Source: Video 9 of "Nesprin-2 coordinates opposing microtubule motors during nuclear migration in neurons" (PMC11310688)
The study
The authors use mouse cerebellar granule cells and cell lines to test how Nesprin-2, a nuclear-envelope protein, works with the microtubule motors dynein and kinesin-1 in nuclear migration.

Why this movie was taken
It is part of a drug-inducible cargo assay in cultured mouse cerebellar granule cells. Rapalog links peroxisomes to one of three constructs: Kif5B (truncated active kinesin-1), BicD2 (N-terminal part of a dynein activator) or SR48ΔKASH (Nesprin-2 fragment with the motor-binding region, without the membrane anchor). Green is DCX-GFP, labelling microtubules; magenta is peroxisomes (PEX-mCherry-FKBP). The lower black-on-white panel appears to be the thresholded peroxisome channel (unlabelled). The file seems to join clips of different cells; their order is not labelled in the frames seen, but is probably Kif5B, BicD2, SR48. Frames are 5 s apart (Kif5B, SR48) or 4 s apart (BicD2). The clock, apparently min:s, reads 00:15 in the first frame and 54:45 in the last, and probably restarts with each clip. Scale bar 5 µm.

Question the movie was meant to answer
How do peroxisomes move relative to the labelled microtubules with each construct, where do they go, and for how long do they keep moving?

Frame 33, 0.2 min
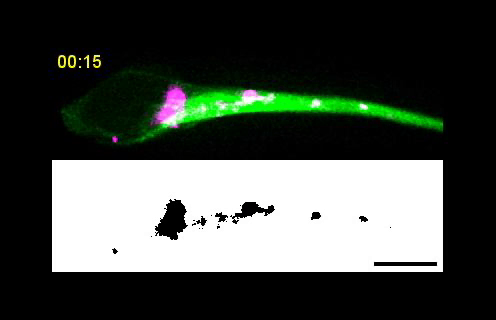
A migrating cerebellar granule cell moves its nucleus into a leading process packed with microtubules, which are tracks for kinesin-1, usually moving toward plus ends, and dynein, moving toward minus ends. In other work, microtubules around the nucleus of these cells appear mixed in polarity [PMC7080992]; those in the process are probably mostly plus-end outward. Nesprin-2 normally sits in the outer nuclear membrane and recruits both motors; here its role is tested on a substitute cargo. Rapalog joins the FKBP on each peroxisome to a motor, adaptor or Nesprin-2 fragment, so the organelle's travel reports which motor activity was recruited, free of the nucleus's bulk and other attachments.

This is the Kif5B cell, named by the movie's opening title card, so peroxisomes should be pulled outward. DCX-GFP marks a dense microtubule bundle filling the process and a thin shell around the unlabelled nucleus. Most peroxisomes are gathered in a two-lobed mass about 3 µm across at the junction of nucleus and process, with a compact group about 6 µm out, smaller ones along the proximal bundle, two isolated ones roughly 11 and 15 µm out, and one beside the nucleus. This could be the resting distribution or the start of recruitment, since the frame does not show when rapalog was added. Overlap with DCX-GFP places peroxisomes among the tracks but does not prove motor attachment.

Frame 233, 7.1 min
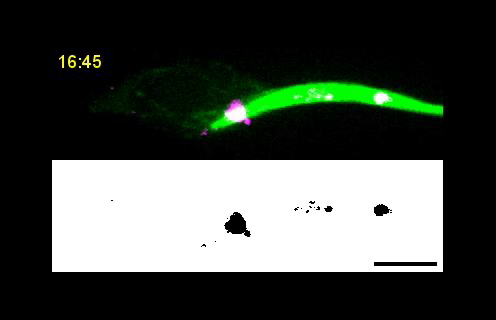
Kif5B-linked peroxisomes now make long runs along the process in both directions. One compact group about 1.2 µm across, the only one of its size, travels about 15 µm outward by 03:15, including 6 µm in 30 s. It returns about 16 µm to the proximal process by 08:00, goes out the same distance by 15:00, and drifts partly back by 16:45. The fast outward steps fit active kinesin-1; the returns mean something also pulls inward, probably endogenous dynein on the peroxisomes or kinesin-1 on the few microtubules with plus ends toward the nucleus. Smaller peroxisomes shuttle too and grow scarcer, so some have probably left along the process, though merging and focus contribute.

The main mass rounds up from about 3 µm to under 2 µm across within the first 2–3 minutes. It advances 3–4 µm by 04:15 while the bundle's base has hardly moved, slips back about 2 µm by 05:00, then advances again with the base, ending about 5–6 µm ahead. The first excursion is therefore its own movement; the later one is probably largely shared with the cell body, whose nuclear region moves forward about 4 µm and lengthens. A persistent proximal cluster shows that active kinesin-1 has not cleared all peroxisomes outward; tethering or endogenous dynein could hold it.

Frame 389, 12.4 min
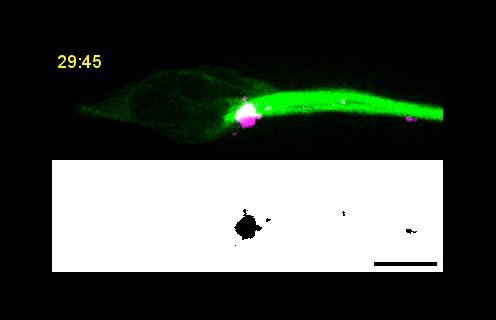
The cell loses most Kif5B-linked peroxisomes from the visible process, except for one cluster held at its nuclear end. The large travelling group runs outward past the edge of view by about 17:45 and does not return. Small peroxisomes keep shuttling: several spots occupy the process at 25:30 and only a few remain at 30:00. By the end, peroxisome signal outside the main cluster is roughly a tenth of its starting value, whereas the cluster's has fallen only by about half, so fading alone does not explain the loss and net outward transport is likely. The process tip is out of view here; in the authors' companion recording of another Kif5B cell, peroxisomes collect at the tip and few stay near the nucleus after an hour.

The main cluster stays just under 2 µm across and ends about 1 µm farther out, much as the bundle's base does, so it is probably held there rather than walking along it. Size, tethering or inward pull by endogenous dynein could each outweigh the recruited kinesin-1.

The nucleus makes no clear advance, while a thin DCX-GFP-marked trailing process extends about 3 µm rearward, so the earlier forward movement was not sustained. DCX-GFP strands beside the nucleus become clearer, consistent with microtubules flanking it, though focus may contribute.

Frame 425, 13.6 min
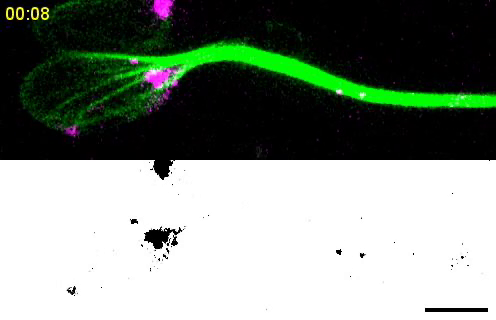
A different granule cell now begins the BicD2 test, identified by the movie's title card. The N-terminal BicD2 fragment links dynein to dynactin and activates it, so once rapalog recruits it, peroxisomes in the process would be expected to travel toward the nucleus, where minus ends probably predominate.

At 00:08, DCX-GFP microtubules splay over the nucleus as separate strands and converge into one bundle. The largest peroxisome mass, about 3 µm across with a ragged fringe, lies near this convergence; a neighbouring cell has a similar cluster beside its nuclear region. Two peroxisomes remain about 14 and 16 µm out along the process, one lies on a strand beside the nucleus and another at the cell's rear. This early state gives no direction of travel, and the cluster is probably close to the resting arrangement rather than dynein's work: in the authors' companion recording, another granule cell at the moment of rapalog addition already has its peroxisomes gathered at the base of the process.

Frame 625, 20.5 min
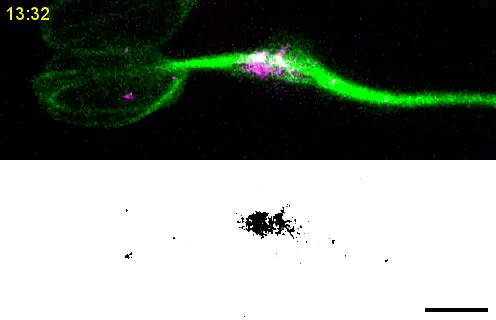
With BicD2 recruiting dynein, the main peroxisome mass leaves the nucleus for the leading process, rather than moving toward the nucleus. Until about 05:30 it mostly reshapes near the nucleus; by 06:08 small peroxisomes reach ahead of it. The main departure is abrupt: between 09:08 and 10:08 the leading edge of the mass extends about 7 µm along the DCX-GFP bundle, roughly 0.1 µm/s. By 10:32 a compact group has formed about 9 µm ahead of the starting site, the rest follow, and by 13:32 they have regathered there. Meanwhile the nuclear rear advances only about 1–1.5 µm, so cell-body movement cannot explain the shift.

The peroxisomes regather where the process swells and DCX-GFP microtubules spread apart. In other work, organelles of migrating granule cells, including the centrosome, move into such a dilation before the nucleus follows [PMC5331215]. Minus ends focused there, or mixed polarity in the proximal process, could let dynein pull forward. No centrosome marker tests this. A moving centrosome carrying the cluster fits the fast step poorly, since centrosomes in these cells average about 0.01 µm/s in that work, though an average includes pauses; flowing cytoplasm remains possible. The neighbour's cluster leaves view by 13:32, its fate unclear.

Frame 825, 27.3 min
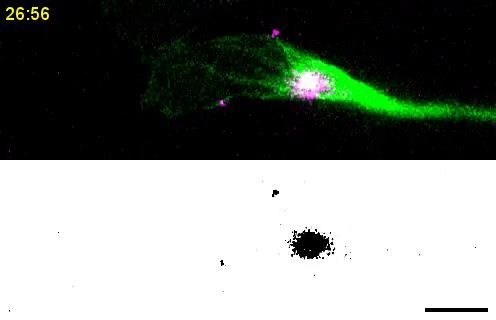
The cell now brings its nucleus up to the swelling, the second step of a two-step migration cycle. At first the nucleus lags about 6 µm behind the peroxisome mass. Its rear advances 5–6 µm between about 18:20 and 22:30 while its front stays at the neck of the process, so the nuclear region shortens and rounds against the constriction. Between 24:44 and 26:56 the nuclear region pushes a dim lobe forward through the neck, passing through an hourglass shape as DCX-GFP strands part around it; the nucleus is probably squeezing through. By then its rear has gained 8–9 µm and the peroxisome mass about 3 µm.

The peroxisomes are not locked in place: between 18:32 and 19:20 the mass stretches from about 5 to 9 µm long, in both directions, then regathers to 3–4 µm by 20:56. A few outliers run ahead from 22:20 on, but most condense into a round cluster about 3 µm across where strands splay back over the nucleus. Repeated regathering there fits dynein holding cargo at focused minus ends, perhaps at the unlabelled centrosome. The slow advance of the cluster in this interval could be a moving centrosome or bundle carrying it, as organelles precede the nucleus in other granule cells [PMC5331215]. A few peroxisomes stay beside the nucleus, outside the cluster.

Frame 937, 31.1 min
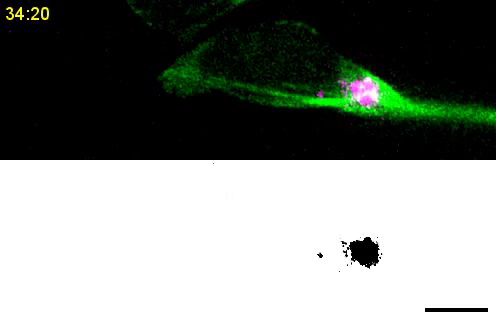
The cell carries its nucleus and peroxisome cluster forward together, about 4 µm each, most of it before about 30:00. Its rear edge gains only about 1 µm, so a small DCX-GFP-rich tail is left behind the nucleus. The cluster stays about 2–3 µm across, just ahead of the nucleus where microtubule strands converge, despite brief lobes and fringes, so much of its advance is probably shared with the cell body or the centrosome.

The stragglers are more telling. One beside the nucleus drifts within about 1 µm until 31:44, jumps about 2.4 µm toward the cluster in the next 12 s, and is no longer separate by 32:08, having probably joined the cluster or left focus. The other drifts rearward by 1–2 µm up to 31:56, then covers about 5 µm along strands flanking the nucleus by 33:08, pauses with a small reversal, and gains about 2 µm more by 34:20. The nucleus barely moves then, so these are probably dynein-driven runs toward minus ends near the cluster, without proving a centrosome there. Peroxisome movement continues beyond 34 min, and dynein can still capture cargo left beside the nucleus.

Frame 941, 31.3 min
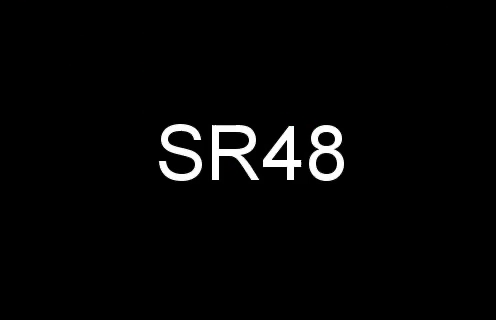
No cell is visible in this frame: the title card ends the BicD2 clip and opens the SR48 test, so there is no transport to report yet. When last seen, the BicD2 cell held nearly all its peroxisomes in one compact cluster just ahead of the nucleus, with one straggler about 2–3 µm behind it.

SR48 tests the Nesprin-2 fragment itself. In other work, the C-terminal part of Nesprin-2 binds kinesin-1 through an LEWD motif and dynein through BicD2 at a separate nearby site, so it could hold both at once [PMC13001094]; without the KASH anchor it should act on whatever organelle rapalog links it to. Mostly kinesin-1 recruitment would be expected to spread peroxisomes outward, mostly dynein to gather them near the nucleus or centrosome, and both to make them reverse direction repeatedly.

The two reference cells set the comparison: Kif5B emptied most of the visible process but left one proximal cluster, whereas BicD2 gathered peroxisomes where microtubules converge ahead of the nucleus.

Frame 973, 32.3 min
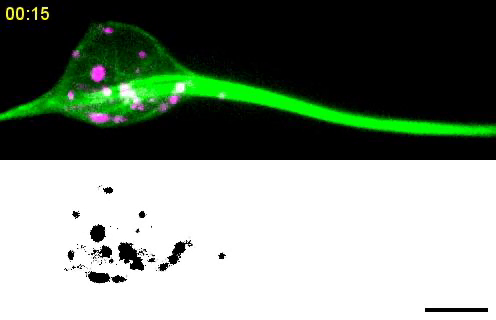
The SR48 test begins in a new granule cell whose peroxisomes are nearly all in the cell body, so this frame gives the starting arrangement and no direction of travel yet. They are scattered as a dozen or so spots and clumps around and over the nuclear region, more dispersed than at the start of the other two clips. That could be this cell's resting state or early motor recruitment, since the time of rapalog addition is not shown.

The DCX-GFP bundle enters from the leading process, runs along one side of the cell body and frays toward a thinner trailing process. The central clump and a group at the process base overlap it, within reach of tracks; others lie off it, where only sparse microtubules show. One peroxisome sits about 2–3 µm into the leading process, and the next 20 µm or so are empty. Kinesin-1-driven export should therefore be easy to detect, while dynein recruitment would probably draw the scattered peroxisomes together.

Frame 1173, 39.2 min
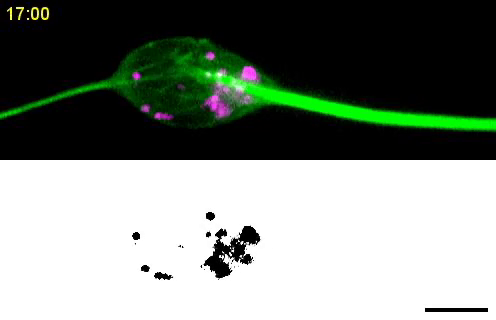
Peroxisomes linked to SR48 collect at the front of the cell body while a few run out along the leading process and back, as expected if the Nesprin-2 fragment engages both kinesin-1 and dynein. By 05:45 most lie in the front half, before the cell body makes its sustained advance. By 17:00 its rear has gained about 5 µm, but the main peroxisome group has gained roughly 8–9 µm and sits where DCX-GFP strands converge into the process. Shared displacement therefore explains only part of the shift. One large clump, probably the same throughout, goes from mid-body to the front edge; a few peroxisomes stay behind.

Export reaches about 13 µm along the process by 05:45 and 20 µm by 08:30, and both excursions probably reverse: the first spot comes back about 7 µm by 06:30, and the second comes back about 10 µm between 08:45 and 09:15, near 0.3 µm/s. Another spot reaches about 14 µm at 11:30; none remains in view at 17:00. The fast inward runs fit dynein, and fast turnover explains why the process stays nearly empty. Kinesin-1 toward plus ends or dynein toward a forward centrosome could each drive the frontward gathering, and nuclear rotation, frequent in these cells [PMC7080992], may contribute.

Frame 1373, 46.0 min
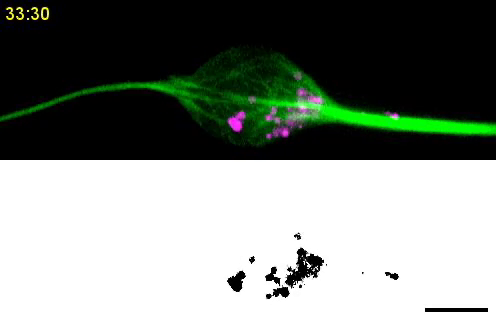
Peroxisomes linked to SR48 keep moving in both directions to 33:30, as expected if Nesprin-2 recruits opposing motors. The largest clump, recognisable by its size, leaves the front edge after 19:45 and moves 5–6 µm rearward along one side of the nuclear region, mostly by 24:30. It stays near the rear, passes round it to the opposite side between 28:30 and 30:00, then goes about 4 µm forward. Its earlier arrival at the front was therefore not stable capture. Between 21:00 and 23:00 the clump passes a smaller peroxisome on the same side that hardly moves, so rigid nuclear rotation does not explain the rearward run, and a kinesin–dynein tug-of-war on mixed-polarity microtubules fits better. Between 28:30 and 31:00 some neighbours sweep round the rear with the clump, so rotation may contribute to that turn.

Export into the leading process continues in brief visits: spots about 8 µm out at 18:45, 13 µm at 24:30 and 15 µm at 28:15, others at its base, and ones about 10–13 µm out around 30:00–31:00. The front group persists where DCX-GFP strands converge. It advances about 5–6 µm, much like the cell body, whose rear moves mainly after 28:00, so most of that is shared displacement.

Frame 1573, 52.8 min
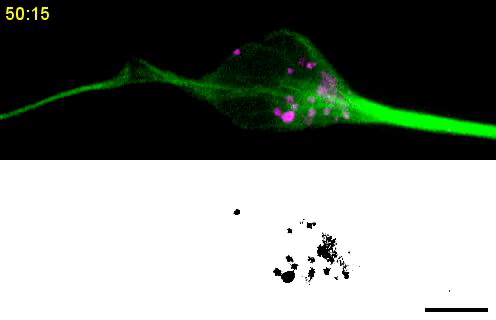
SR48-linked peroxisomes are still changing direction at 50 min, as expected if Nesprin-2 recruits both kinesin-1 and dynein. The largest clump advances 6–7 µm along one side of the nuclear region by about 48:00, then falls back 2–2.5 µm by 50:15. The cell body gains 2–3 µm overall, but it stalls after about 44:00 and its front and rear recoil by roughly 1 µm between 47:30 and 50:15, as the trailing process buckles. Part of the clump's fall-back is therefore shared, and only the remainder needs a motor reversal.

On the opposite side, a small peroxisome, probably the same one throughout, drifts about 5 µm rearward after 42:00. That counterflow fits nuclear rotation, but a neighbour at the rear hardly moves while the clump pulls about 5 µm ahead of it, and the opposite peroxisome continues rearward after the clump turns back. Rigid rotation alone is therefore less likely than motors switching on mixed-polarity microtubules.

Peroxisomes enter the leading process repeatedly, reaching about 10–12 µm between 34:00 and 37:00 and 5–6 µm at 47:30, but do not accumulate there. The front group stays where DCX-GFP strands converge, moving with the cell body.

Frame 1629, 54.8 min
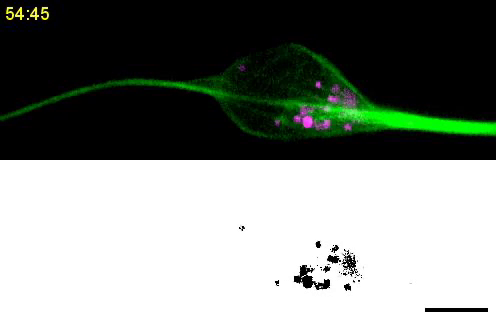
SR48-linked peroxisomes are still moving both ways when the clip ends at 54:45, consistent with Nesprin-2 engaging kinesin-1 and dynein. A small peroxisome beside the largest clump shifts about 2 µm rearward between 51:45 and 52:30, then, if it is the same one, returns about 2 µm by 54:45. The clump barely shifts during the rearward step, so local motor switching on mixed-polarity microtubules explains this better than nuclear rotation.

The clump's own advance, about 1.6 µm and mostly after 53:15, is close to that of the front group and cell rear, so it is probably largely shared displacement. The buckled DCX-GFP strand of the trailing process rejoins the main shaft and the kink is gone by 52:15, before the cell body advances, so tension from that advance does not explain it.

Export stays sparse and brief: spots lie about 4 µm along the process at 51:45 and 6–7 µm along it at 52:00, another is at its base at 52:30 and about 3 µm out at 52:45, and none persists. Most peroxisomes remain where microtubules converge ahead of the nucleus, but without full clustering or outward clearance.

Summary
Rapalog recruits motor activity to peroxisomes in migrating granule cells, using microtubules that run from around the nucleus into the leading process. Times here are clip clocks.

In the Kif5B cell, a compact peroxisome group runs about 15 µm out along the process, back and out again (00:00–15:00), then leaves view near 17:45. Peroxisomes outside the main cluster dwindle to about a tenth by 30:00. The main cluster, rounded up within 2–3 minutes, stays at the base of the process.

In the BicD2 cell, the cluster stays near the nucleus until about 05:30. It streams into the process mainly between 09:08 and 10:32 and regathers 8–9 µm ahead by 13:32, with the nucleus lagging. The cluster stretches and regathers (18:32–20:56); the nucleus catches up between 18:20 and 26:56, apparently squeezing through the neck. By 34:20 almost all peroxisomes form one compact cluster in front of it.

In the SR48 cell, scattered peroxisomes gather toward the front of the cell body by 17:00. A few run into the leading process and back, as far as 20 µm at 08:30. Others reverse direction around the nucleus until 54:45, while the cell body advances. This fits Nesprin-2 engaging both kinesin-1 and dynein.

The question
The movie answers largely. With Kif5B, peroxisomes run both ways in the process but are progressively lost outward, except for a retained proximal cluster; the tip is out of view, but in the authors' companion recording Kif5B peroxisomes collect there. With BicD2, peroxisomes gather where microtubules converge ahead of the nucleus (13:32–34:20), and stragglers run to them along the nucleus between 31:44 and 34:20. With SR48, they move both ways, favouring the front of the cell body, with brief export to the process. Movement continues to about 30, 34 and 55 min respectively, essentially to the last frames, so no stopping time is shown.

Large or isolated peroxisomes can be followed, small crowded ones cannot. No polarity marker, no-rapalog control or motor inhibition is seen, so SR48's use of both motors is inferred.

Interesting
1. The BicD2 cluster leads the nucleus, which later closes the gap (09:08–26:56). Dynein may carry cargo to minus ends at a forward centrosome, or a moving centrosome may carry the cluster. The leading peroxisomes go about 0.1 µm/s, roughly ten times the average centrosome speed reported in these cells [PMC5331215], which favours transport, though cytoplasmic flow is not excluded. A centrosome marker, with and without rapalog, would separate these.

2. The largest SR48 clump travels rearward, changes side of the nucleus and returns (19:45–48:00). Motors may switch on mixed-polarity perinuclear microtubules; the clump passes a same-side peroxisome that stays put, so rigid nuclear rotation explains it less well, but some dragging is possible as it rounds the rear. I am moderately confident. Track chromatin spots and EB3 comets together, then inhibit each motor.

3. The SR48 cell body advances roughly 13 µm over 55 min despite carrying an unanchored motor-binding fragment. Peroxisome-bound SR48 may not remove enough motor from the nucleus to block migration, or other forces may suffice. The advance is clear; its meaning is speculative from one cell. Compare nuclear speed across SR48 expression levels, with and without rapalog, and in Nesprin-2-depleted cells.

